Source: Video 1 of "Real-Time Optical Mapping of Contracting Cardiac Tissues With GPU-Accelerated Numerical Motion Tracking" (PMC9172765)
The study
The authors test five open-source, GPU-run motion-tracking algorithms on fluorescence videos of moving cardiac tissue, comparing speed and accuracy. Tracked displacements are used to warp each raw frame back to a reference frame.

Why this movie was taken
It is the sinus rhythm example, an isolated rabbit heart filmed ex vivo without drugs that block contraction. The heart is stained with the voltage-sensitive dye Di-4-ANEPPS, whose measured fluorescence falls when tissue depolarises. Recorded at 500 fps (2 ms per frame), 320 × 440 pixels, Basler camera. Two panels: left, labelled "Original Recording"; right, labelled "Motion Compensated" (Farnebäck algorithm). The opening is raw greyscale fluorescence. The unlabelled closing frames appear to be the same pair as pixel-wise normalised maps (each pixel rescaled over a short time window, 20 ms in the matching figure; dark is meant to indicate depolarised tissue). Playback speed is not stated and many frames are repeats; no clock or scale bar is visible in the frames supplied.

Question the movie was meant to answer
How do the raw video and the normalised maps of a beating heart compare with and without numerical motion compensation?

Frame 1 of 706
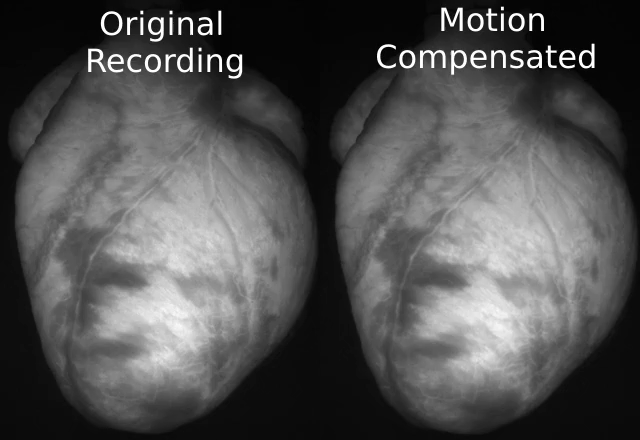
This is an isolated rabbit heart beating in sinus rhythm, with its ventricles tapering to the apex, the atrial appendages flanking the base, and coronary vessels branching over the ventricular surface toward the apex. In a normal beat, the sinus node fires first. The impulse crosses the atria, pauses at the AV node, then spreads through the His-Purkinje network, so that the ventricles depolarise within tens of milliseconds. Calcium entry then triggers further calcium release from the sarcoplasmic reticulum, and the myocytes shorten shortly after their upstroke.

Di-4-ANEPPS sits in the myocyte membranes and dims on depolarisation, typically by only a few percent. With contraction left unblocked, textured muscle sliding past a fixed pixel can produce a larger change than voltage does. The experiment tests whether tracking and warping the tissue can separate the two.

At this instant the heart has nearly the same shape and vessel positions in both panels, as expected at or near the reference frame. The ventricles are probably relaxed, but one frame cannot establish the phase of the beat. The bright muscle and dark patches are not a voltage map; they probably reflect uneven dye loading, perfusion, illumination and surface anatomy. That fixed texture gives the tracker features to follow.

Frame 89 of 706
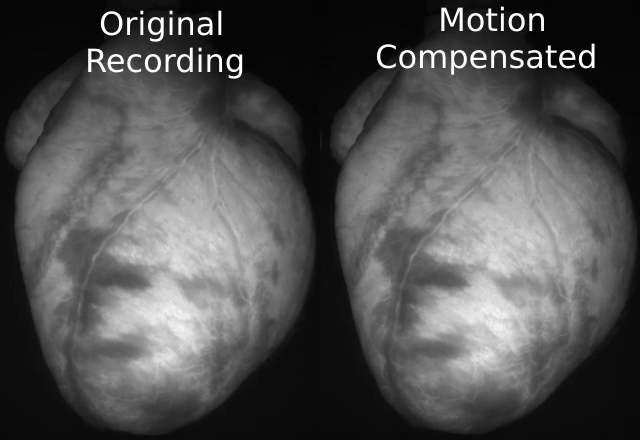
The ventricles go through a full beat and nearly return to their starting shape. First, while they are still at rest, both atrial appendages draw in slightly, as atrial contraction ahead of the ventricles would do. The ventricular muscle then dims abruptly by about 5-7%, in both panels and before any large movement, which fits Di-4-ANEPPS reporting depolarisation. Shortening follows: the apical muscle rises toward the base, then the base descends by about 6% of the heart's length. Apical landmarks swing sideways by a similar distance while the base moves much less, and the vessels beside the nearer margin shift although its outline barely moves. This unequal motion suggests rotation as well as shortening, in keeping with helically wound ventricular fibres, though some of it could be the whole heart swinging. The far wall is drawn inward.

Recovery probably follows calcium return to the sarcoplasmic reticulum and crossbridge detachment. By now most ventricular landmarks are within about 1% of the heart's length of home, while both appendages still sit slightly low.

After compensation the ventricular vessels stay almost fixed. The appendage farther from the origin of the coronary vessels is visibly deformed at peak excursion, so it is tracked less well.

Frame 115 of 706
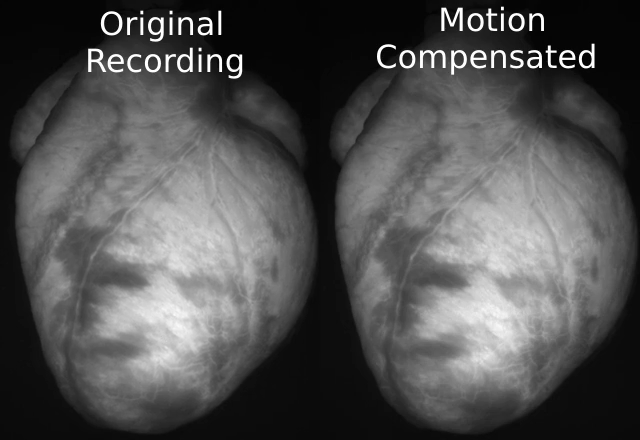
The ventricles complete the last, slow part of their relaxation, and the atria then contract ahead of the next beat. The coronary vessels and dark patches first creep back to their resting places, which fits gentle untwisting and lengthening as the remaining crossbridges detach. Both appendages return with them.

The ventricular landmarks then stay almost still, yet both appendages are pulled inward together by roughly 1-2% of the heart's length. Passive recoil is a poor explanation, because the ventricles had already stopped moving. Atrial contraction before ventricular activation fits better: in sinus rhythm the atria fire first and the AV node delays the impulse. The same inward pull preceded the previous beat. The appendages darken only gradually as they move, so this is mechanical evidence; no abrupt atrial upstroke can be read from their fluorescence.

In the compensated heart, the ventricular vessels and patches hold almost still, so slow displacements of this size are tracked well. Ventricular fluorescence is steady, so their upstroke has not yet come.

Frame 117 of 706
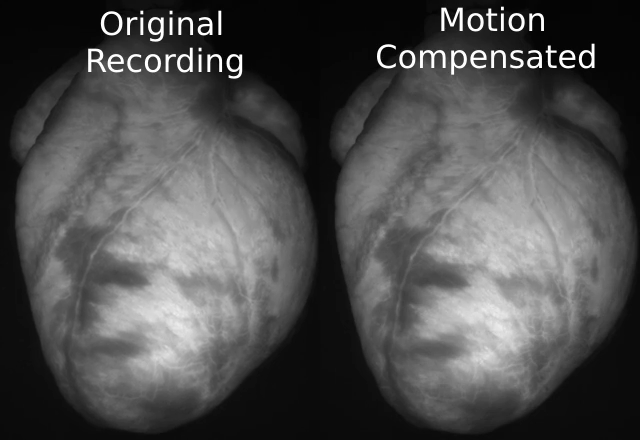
The ventricles are depolarising: their central muscle dims by about 5-7% while the coronary vessels, dark patches and outline move very little. Di-4-ANEPPS loses fluorescence as the membrane depolarises, and the upstroke comes before shortening, because calcium must still enter, trigger release from the sarcoplasmic reticulum and bind troponin. The dimming appears in both panels, so sliding texture cannot explain it.

The dimming is uneven. The base and the far wall toward the apex have lost only about 1-2%, so the front is probably caught partway across the ventricles, with those regions still waiting. A change in lamp output is unlikely for the same reason: it would dim all tissue in proportion. The contrast is too low for an edge to stand out by eye in raw fluorescence. In sinus rhythm the Purkinje network delivers the impulse to much of the inner wall almost at once, so the outer surface can activate within a few recorded frames. The atria, already drawn in, contracted just before this. Contraction following soon would complete the sequence.

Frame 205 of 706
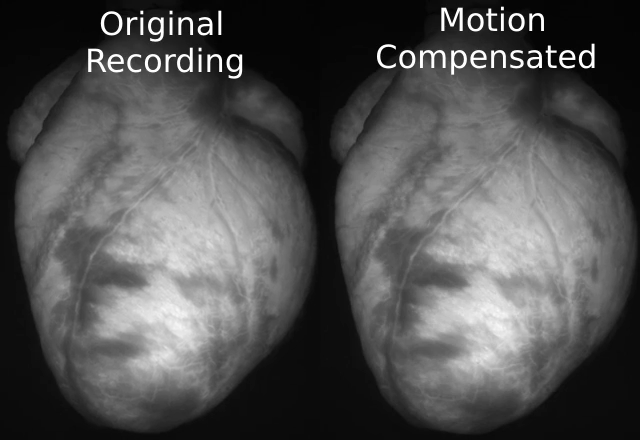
The ventricles finish depolarising, contract and then relax. The base and the far wall, which lagged at the first dimming, dim next, and shortening grows from there. The coronary vessels and dark patches slide toward the nearer margin while the opposite wall draws inward, and both appendages are pulled toward the apex. This suggests that the ventricles shorten along their length, drawing the base down, as well as rotating. The landmarks then return more gradually as crossbridges detach.

The ventricular muscle has regained nearly all of its fluorescence from before the beat, in both panels and at almost the same shape. Because the first beat recovered in the same way, this fits repolarisation better than drifting illumination. When repolarisation happened cannot be read: during contraction some regions brighten while others dim even after warping, and in other rabbit hearts motion through uneven light leaves such changes after tracking (PMC7264405).

Both appendages are back near their relaxed positions. They lie farther out than at the dimming because the atria were then contracted.

Compensation holds the ventricular vessels nearly still throughout. At peak contraction one appendage and the lower edge of the far wall are left distorted, so voltage there would be less trustworthy.

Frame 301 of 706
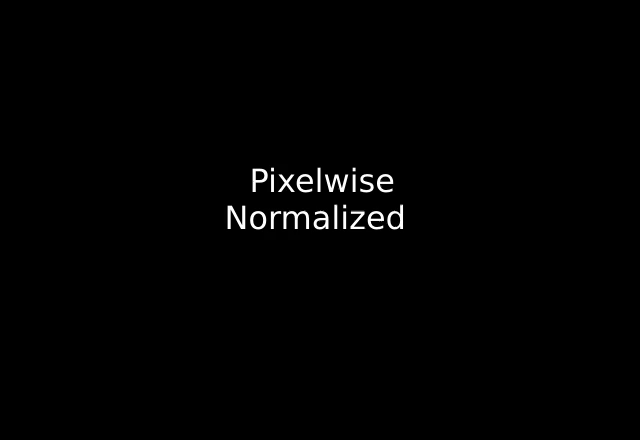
The heart completes a third beat in the same order: the atria contract, the ventricles depolarise, and the ventricles shorten and relax. Both appendages first draw inward while the ventricles are still. The ventricular muscle then dims by about 5-7%, again in the centre before the base and far wall. The coronary vessels and dark patches slide toward the nearer margin, the far wall draws inward and the base descends. The landmarks then come most of the way back before the raw sequence ends. The three beats begin at equal intervals, as a steady sinus rhythm should. Dimming before motion in each of them strengthens the case for depolarisation triggering calcium release and then shortening.

Compensation again holds the ventricular vessels nearly in place, but at peak contraction one appendage and the lower edge of the far wall are left bulging.

The title now announces pixelwise normalisation, so no tissue is visible. Rescaling each pixel over a short window should cancel fixed differences in dye and illumination and enlarge the small voltage-related drop. It will equally enlarge any brightness change from sliding texture, which is what the two maps should reveal.

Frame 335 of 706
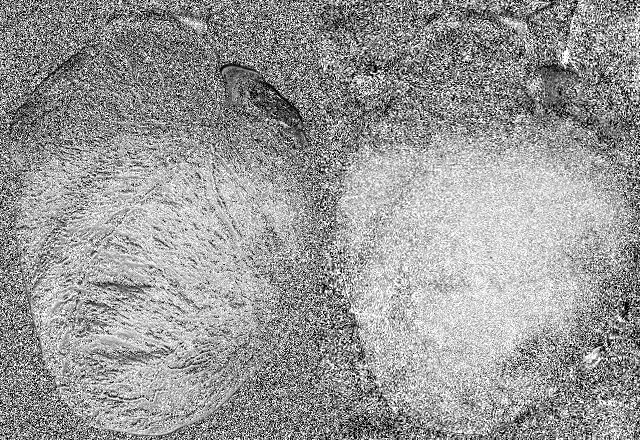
The ventricles are changing fluorescence together: with motion compensated, most of their surface is almost uniformly bright, well above the random speckle of the background. Each pixel is ranked only against its own values within a short window, so bright means high within that window, not a fixed voltage. Two states would fit: muscle still at rest just before its upstroke, if the window reaches ahead, or muscle repolarising. One map cannot choose between them.

Without compensation, the same ventricles carry fine dark streaks and relief along vessels and patches. Small movements of textured muscle are therefore imitating depolarisation. Most streaks vanish after warping; a faint one persists, probably residual misalignment.

The appendage beside the origin of the coronary vessels is dark with a sharp rim in the uncorrected map, but after warping only a small dark patch remains at its inner end. Motion therefore explains much of the darkness. In the raw beats this appendage is drawn inward just before the ventricles depolarise, so atrial contraction is a likely source if the ventricles are about to fire. An atrial upstroke cannot be read here.

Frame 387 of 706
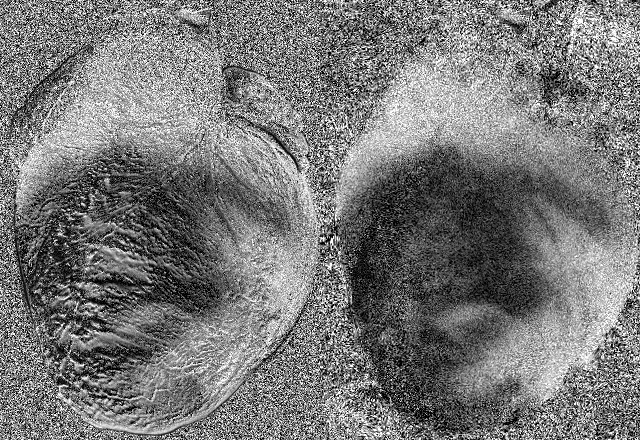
The ventricles are now depolarising in sequence. With motion compensated, Di-4-ANEPPS fluorescence first falls in two patches along one ventricular margin. These merge into a band, whose front sweeps across toward the opposite wall and covers much of the surface within about six successive maps. Two starting patches, then rapid broad darkening, suggest epicardial breakthroughs fed by Purkinje fibres, with gap junctions carrying current between neighbouring myocytes. A finger first dims as a faint detached dash ahead of the front, then joins it, so it may be another breakthrough, though it lies near the earlier residual streak. A second strip, below the appendage on the opposite wall, also dims early and leaves a brighter wedge between itself and the main front.

The rest of the opposite wall, an island toward the apex and the base remain bright. The base rises from speckle to bright several maps before the front reaches it, suggesting that the window reaches ahead and that this muscle activates later. The uniform brightness at frame 335 was therefore probably rest before the upstroke.

Without compensation, the same front is visible but broken by sliding texture, so warping cleans the wave rather than creating it.

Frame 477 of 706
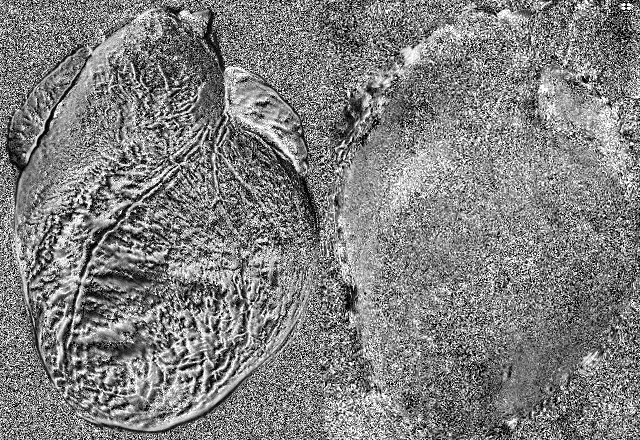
The ventricles finish depolarising and probably enter the action potential plateau. With motion compensated, the front fills the apical island and opposite wall, then climbs to the base, which darkens last. From the first patches to the base takes about ten successive maps, so at least about 20 ms at this camera rate. The late base probably includes the right ventricular outflow tract; in sheep, that tract's outer surface also activates after both free walls (PMC12259691).

Darkness then fades in roughly the same order: first along the early-activated margin, last in parts of the base and the opposite wall toward the apex. Most places stay dark for only about ten maps. This is probably not repolarisation: in isolated rabbit ventricle 80% repolarisation took about 138 ms (PMC10115947). The short window simply moves past the upstroke, leaving the ventricles almost as speckled as the background.

Without compensation, vessel relief builds first in early-activated muscle, then at the base, then over the opposite wall. The base activates last yet slides almost at once, so it is probably pulled by muscle already shortening rather than by its own contraction. Motion finally dominates that map. The faint bright band left after warping, and the bright appendage, could be residual motion or real voltage change.

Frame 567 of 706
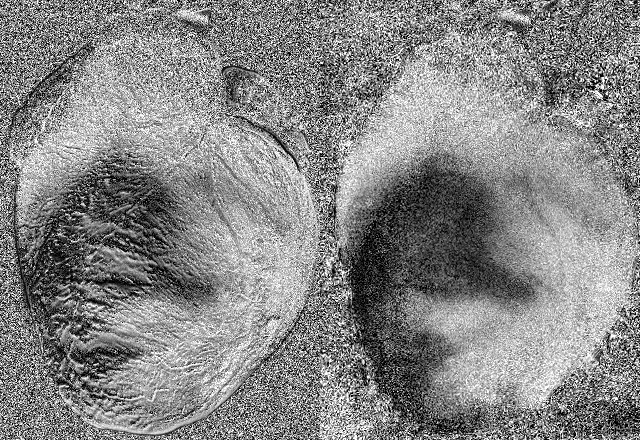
The ventricles keep contracting to the end of this recorded stretch, and the same excitation is then shown a second time. The contracting muscle shows strong vessel relief without compensation but almost featureless speckle after warping, so little voltage change remains in this plateau-like phase. The appendages swap brightness in opposite directions, one brightening as the other darkens. Their being swung by the ventricles explains that better than atrial depolarisation does.

Uniform brightness then returns abruptly with no relaxation shown. Even the random background speckle repeats exactly, so this is a replay of the same beat, not a new one, and it says nothing about reproducibility. The raw beats do: the central muscle dimmed before the base and far wall in all three.

In the replay the same two patches darken along the same margin and merge, and the finger widens until it is continuous with the front in both maps. The island toward the apex, the opposite wall and the base are still bright, waiting to activate.

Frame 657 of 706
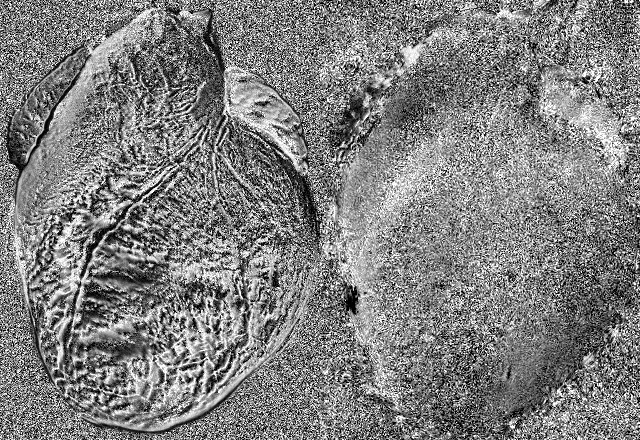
The replayed beat carries the ventricles through the end of depolarisation and into contraction. With motion compensated, the front fills the apical island, then the opposite wall, and climbs to the base last. At one point nearly the whole surface is dark together, so almost all of it activates within the span of one window, about ten maps. Such speed fits Purkinje delivery.

The darkness then lifts in the order it arrived. The early margin and the finger clear first, while the wedge below the finger, which was still bright when the finger was dark, clears later. This wake is not a separate test, because the moving window makes any early drop, real or false, end early too. Better support comes from the raw beats: in all three, the finger had completed its drop in brightness when the wedge below it had not, with the muscle hardly moving. The finger is therefore probably real early activation.

Without compensation, vessel relief grows in early-activated muscle, then at the base and over the far wall as shortening takes over. The appendages again change in opposite directions, and their patchy edges remain after warping, so no atrial voltage can be read there.

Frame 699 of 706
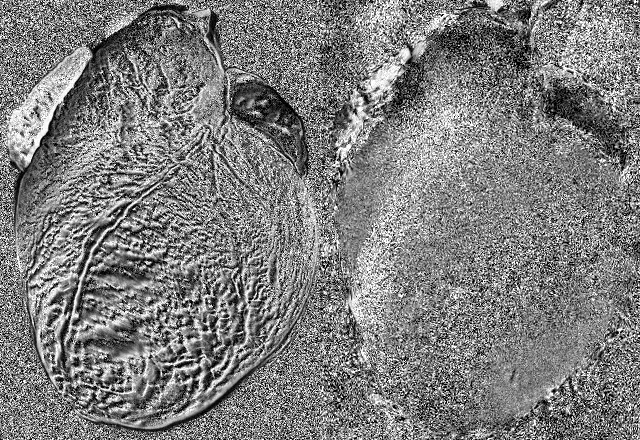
The ventricles stay in the contraction phase, with excitation already past and no new wavefront crossing them; this is still the replayed beat. Without compensation, vessel relief weakens over the opposite wall, most of all below the darkening appendage, but stays strong at the base and around the large vessel and dark patches. Movement is probably slowing first on the opposite wall, although rescaling hides actual speed. With compensation, most ventricular muscle remains speckled, as expected of a plateau in which voltage changes little within each short window.

The base darkens mildly and a pale band sharpens beside the early-activated margin. Neither spreads like the earlier front, so residual motion or changing illumination of the moving surface is likelier than re-excitation, though slow voltage change cannot be excluded.

The appendages gradually exchange brightness in both maps, one brightening as the other darkens. Shared atrial depolarisation should darken both, so ventricular traction is the better explanation. Warping thus recovers the ventricular wave but leaves atrial voltage unreadable, and repolarisation is never clearly shown in the normalised maps.

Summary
In this rabbit heart, each beat runs from atrial contraction to ventricular depolarisation and then ventricular shortening. The raw video shows three beats at equal intervals; playback speed is unstated, so the rate cannot be given. Before each beat both appendages draw inward while the ventricles are still (clearest by frame 115). The ventricles then dim by about 5-7% with little movement (frame 117), as expected of Di-4-ANEPPS at the upstroke. The centre dims before the base and far wall. Contraction and relaxation follow by 89 and 205, and a third beat relaxes most of the way before the title at 301.

The normalised maps resolve the excitation of one beat. The ventricles are uniformly bright at 335, probably resting before the upstroke. By 387, two patches along one margin have darkened and merged, and a front is crossing toward the opposite wall. By 477 it has filled an apical island and that wall, reached the base last and given way to speckle, probably the plateau. This spread takes about ten maps, at least about 20 ms at 500 fps. Vessel relief in the uncorrected map follows in early-activated muscle, then the base, then the opposite wall. Frames 567-699 replay the same beat exactly.

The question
The movie answers this clearly for ventricular activation and partly for the whole heart. In the raw video, compensation holds ventricular vessels nearly still through contraction. The depolarisation dimming is present in both panels, but no wavefront edge stands out by eye. In the normalised maps, sliding texture streaks the uncorrected ventricles at 335 and breaks up the wave by 387. Compensation leaves a smoother front, and because both maps show it, warping did not create it. At 477 and 699, motion relief dominates without compensation, while corrected muscle is mostly speckle. Residual bands and patchy appendages remain, so atrial voltage is unreadable. Raw fluorescence recovers between beats, as repolarisation should allow, but its time course is hidden by contraction, and the maps never clearly show it. Accuracy cannot be judged without a motion-free control.

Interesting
First, activation begins in two patches, with a finger dimming ahead of the front and a strip dimming early on the opposite wall (by 387). These could be separate epicardial breakthroughs fed by Purkinje fibres. In another isolated rabbit heart, sinus activation likewise began at both base and apex of the left ventricle (PMC10115947). I am fairly confident in the pattern, less so in the cause. Endocardial mapping, or ablating the Purkinje network with Lugol's solution, would test it.

Second, an apical island lags its surroundings and the base activates last (387-477). The raw beats agree: in all three, both lag the central muscle (as at 117). This could reflect wall thickness, fibre direction or sparse Purkinje supply; the base probably includes the right ventricular outflow tract, which also activates late in sheep (PMC12259691). The order is fairly certain, the cause is not. Epicardial electrodes would check the timing, and diffusion MRI would map wall thickness and fibres.

Third, the appendages move in two ways. Before each ventricular upstroke both draw inward while the ventricles rest (by 115), which is probably atrial contraction. During ventricular contraction they change brightness in opposite directions (477-519), probably because the ventricles swing them. Confidence is moderate. Atrial electrograms would time any atrial activation; pacing the ventricles during AV block would separate the two movements.

